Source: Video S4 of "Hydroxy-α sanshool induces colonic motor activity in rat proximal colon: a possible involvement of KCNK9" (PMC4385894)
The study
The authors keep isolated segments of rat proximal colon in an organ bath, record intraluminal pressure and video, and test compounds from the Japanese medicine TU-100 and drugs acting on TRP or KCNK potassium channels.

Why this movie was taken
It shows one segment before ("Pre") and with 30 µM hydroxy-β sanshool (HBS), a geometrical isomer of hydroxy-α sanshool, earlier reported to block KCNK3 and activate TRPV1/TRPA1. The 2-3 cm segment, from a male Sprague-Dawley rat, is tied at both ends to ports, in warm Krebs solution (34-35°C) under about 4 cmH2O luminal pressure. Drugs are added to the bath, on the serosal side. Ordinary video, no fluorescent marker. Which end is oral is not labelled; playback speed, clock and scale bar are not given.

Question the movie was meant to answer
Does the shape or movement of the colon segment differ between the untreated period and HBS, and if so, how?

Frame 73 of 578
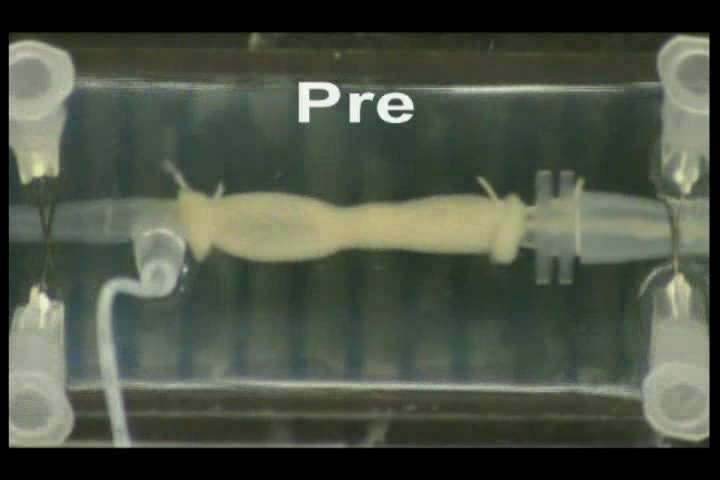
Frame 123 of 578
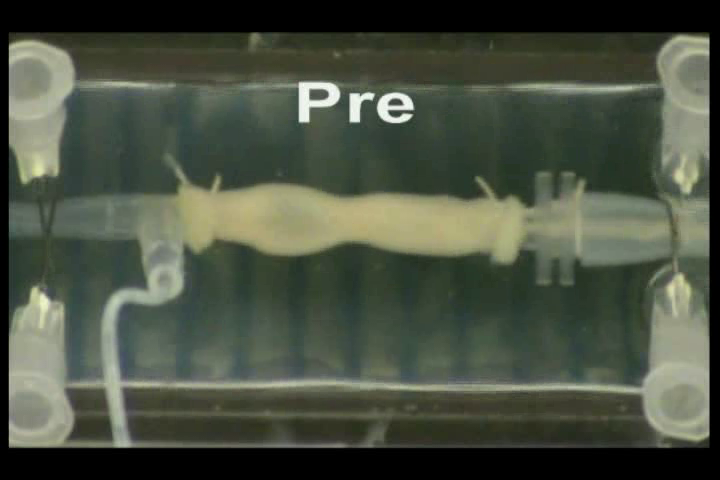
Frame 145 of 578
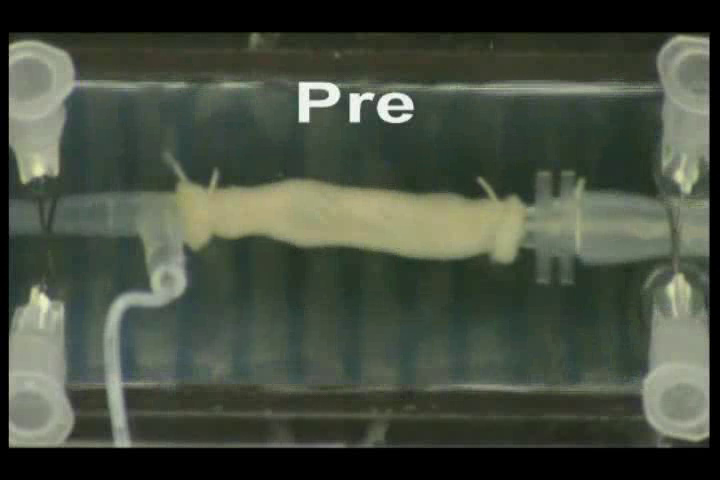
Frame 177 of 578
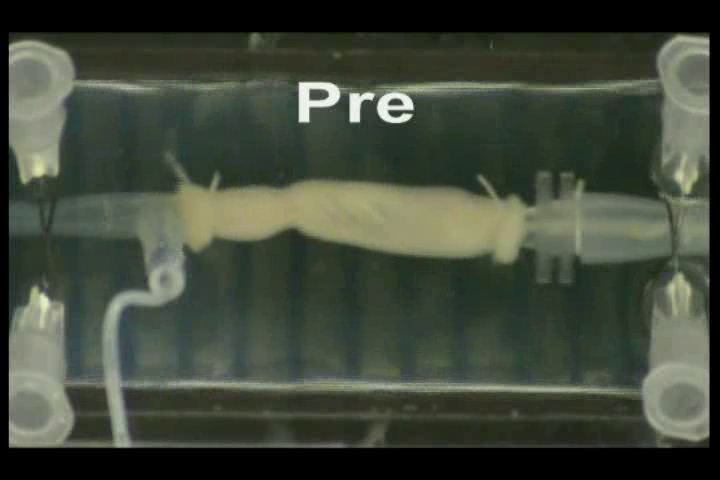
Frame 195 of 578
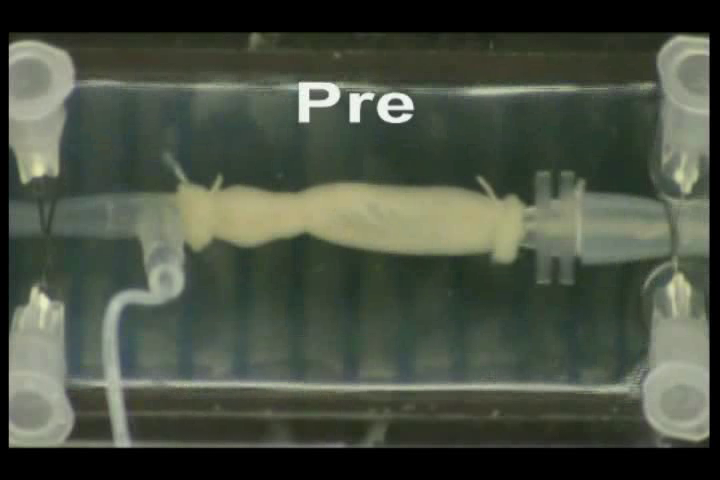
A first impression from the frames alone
Successive constrictions, untreated and with HBS, linger in nearly the same part of the wall. Seen: the first untreated waist sits here (66-116). The first travelling ring slows and fades here (about 231-297). The second wave jumps quickly to this zone (323-346), then creeps and pauses in it (346-445). The HBS waist also hovers near its port-side edge (511-577). The notes treat each stall as separate, and the background predicts no preferred site. Inference: the circular muscle, pacemaker network or myenteric plexus may change here, so that a ring coming from the port loses excitation or meets stronger inhibition. The oblique folds show near or just beyond this zone, so a regional boundary of the proximal colon is possible. A mechanical cause, such as pressure balance between two chambers tied at both ends, could also hold a ring near the middle. My positions are rough readings from the contact sheets.

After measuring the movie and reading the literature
Gut rings slow midway, but not one spot
In one piece of rat colon a squeezing ring slowed and faded near the middle, but the next ring crept through without stopping and other narrowings lingered elsewhere, so the movie does not show a fixed stopping place in the gut wall.

The first reader proposed that contraction rings in this isolated rat proximal colon linger at one place, 40-50% of the way from the side-arm port, before and with HBS. The strongest count goes against it: of two moving untreated rings, one stops there. Their local speeds agree no better than chance (r=0.30; 35% of shifts match it). The deciding test, re-tying the tissue off-centre, cannot be done here.

What is seen: ring 1 slows from about 1.1 to 0.3 px/frame and stops and fades at 0.40 of the length. Ring 2 is slow at 0.16, leaps as ring 1's remnant is lost, creeps at 0.4-0.6 px/frame through 0.37-0.53 without stopping, and then speeds up. A standing waist holds at 0.46-0.51 for about 110 frames, but as the edge of a broadly narrowed half with no arriving ring. With HBS, two shallow minima drift from 0.34 to 0.40, while another waist lingers at 0.79-0.85. So mid-segment slowing is real for ring 1, and slow creep for ring 2; one common site is not shown.

Whether HBS gives an independent repeat is unknown. The width profile across the splice fits an advance of 50 px, but 30 of 148 untreated pairs fit that well too.

No fixed central stall appears in 0 of 5 other movies. S5's ring is fastest mid-segment, and S7's runs to 0.8. Evidence the other way: in untreated S1, 4 of 6 waves lose their narrowing at 0.25-0.51 and are followed by a separate narrowed patch beyond 0.63, and one S6 pre-drug ring slows at 0.42. Mid-segment weakening therefore occurs in other tissue, though not as a lingering ring and not in every segment.

The best account is ordinary wave-to-wave variation in propagation, seen in too few waves. Cause is untested. Load from the full far chamber fits ring 1 (r=-0.83), but position fits equally (-0.85), and ring 2 shows no relation (-0.08). Nothing in the movie bears on pacemaker cells or plexus.

The source paper's HBS map, Fig. 7A, shows about 18 untreated streaks running to three-quarters of the length without a fixed step by eye, possibly in another segment; the passages I read do not mention a stall site. Breaks and arrests of rat colon contractions, including at sustained contractions, are reported for whole colon in PMC3618275. What is left as new is one ring's arrest in one short segment, which is of little weight.

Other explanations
(a) Fixed regional boundary in muscle, ICC or plexus. For: ring 1 arrests at 0.40 and ring 2 is slow just beyond; coarse dwell profiles agree (r=0.83). Against: fine test at chance (r=0.30); standing waist at 0.49; ring 2 crosses; slow places also at 0.16 and 0.82; Fig. 7A shows roughly 18 pre-drug streaks as diagonals to about 75% of the length with no horizontal step by eye, perhaps another segment. About 0.10; no anatomy was tested.
(b) Load from the distended far chamber. For: ring 1 speed falls with far width, r=-0.83 in 11 windows. Against: it falls equally with position (r=-0.85), so the two are confounded; ring 2 shows nothing (r=-0.08, 15 windows), so 1 of 2 rings fits; S5 and S7 rings cross behind a bulged far chamber. About 0.10.
(c) Mid-segment weakening or interruption of contraction, as 4 of 6 waves in S1. It may explain ring 1's fade, but not a ring that lingers without fading. About 0.07 as a separate explanation.
(d) Tracking or editing artefact: possible for ring 2's leap; ring 1's arrest is plain in the raw map. About 0.03.

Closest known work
PMC3618275 (opened, passages only) is nearest. Whole rat colon: LDCs interrupted in the middle of the colon by a relaxation; a tandem's proximal contraction ends mid-colon where another contraction is ongoing; LDCs stop at or are interrupted by a sustained contraction. Same: rings end or break part-way. Differs: whole colon (13.8 cm), not within one 2-3 cm proximal segment. Left as new: only the arrest of one ring at 0.40 of one short segment, too little for a claim.
PMC4385894 (source, opened): same preparation, maps, no stall site.
PMC5266733 (opened, passages): some rat contractions occur only in the proximal colon; four force sites, no ring position.

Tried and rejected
Shared-site test: coarse dwell r=0.83 not upheld by slowness against position with a circular-shift null (r=0.30, fraction 0.35). Far-chamber load: 1 of 2 rings, confounded with position; my earlier reading that ring 2 proceeds as the chamber empties is withdrawn (r=-0.08). HBS as the same waves after a short cut: profiles match at +50 px (r=0.75, against -0.51 unshifted), but 30 of 148 untreated profile pairs 60-120 frames apart match equally well at +40 to +60 px, and 82 of 148 do at some shift, so continuity is possible, not shown. My earlier statement that S1 rings simply die out is corrected: 4 of 6 are followed by a separate far patch. The tracker did find slowing where visible (ring 1; S5 near 0.76). No clock, so speeds are per frame and not comparable across movies.

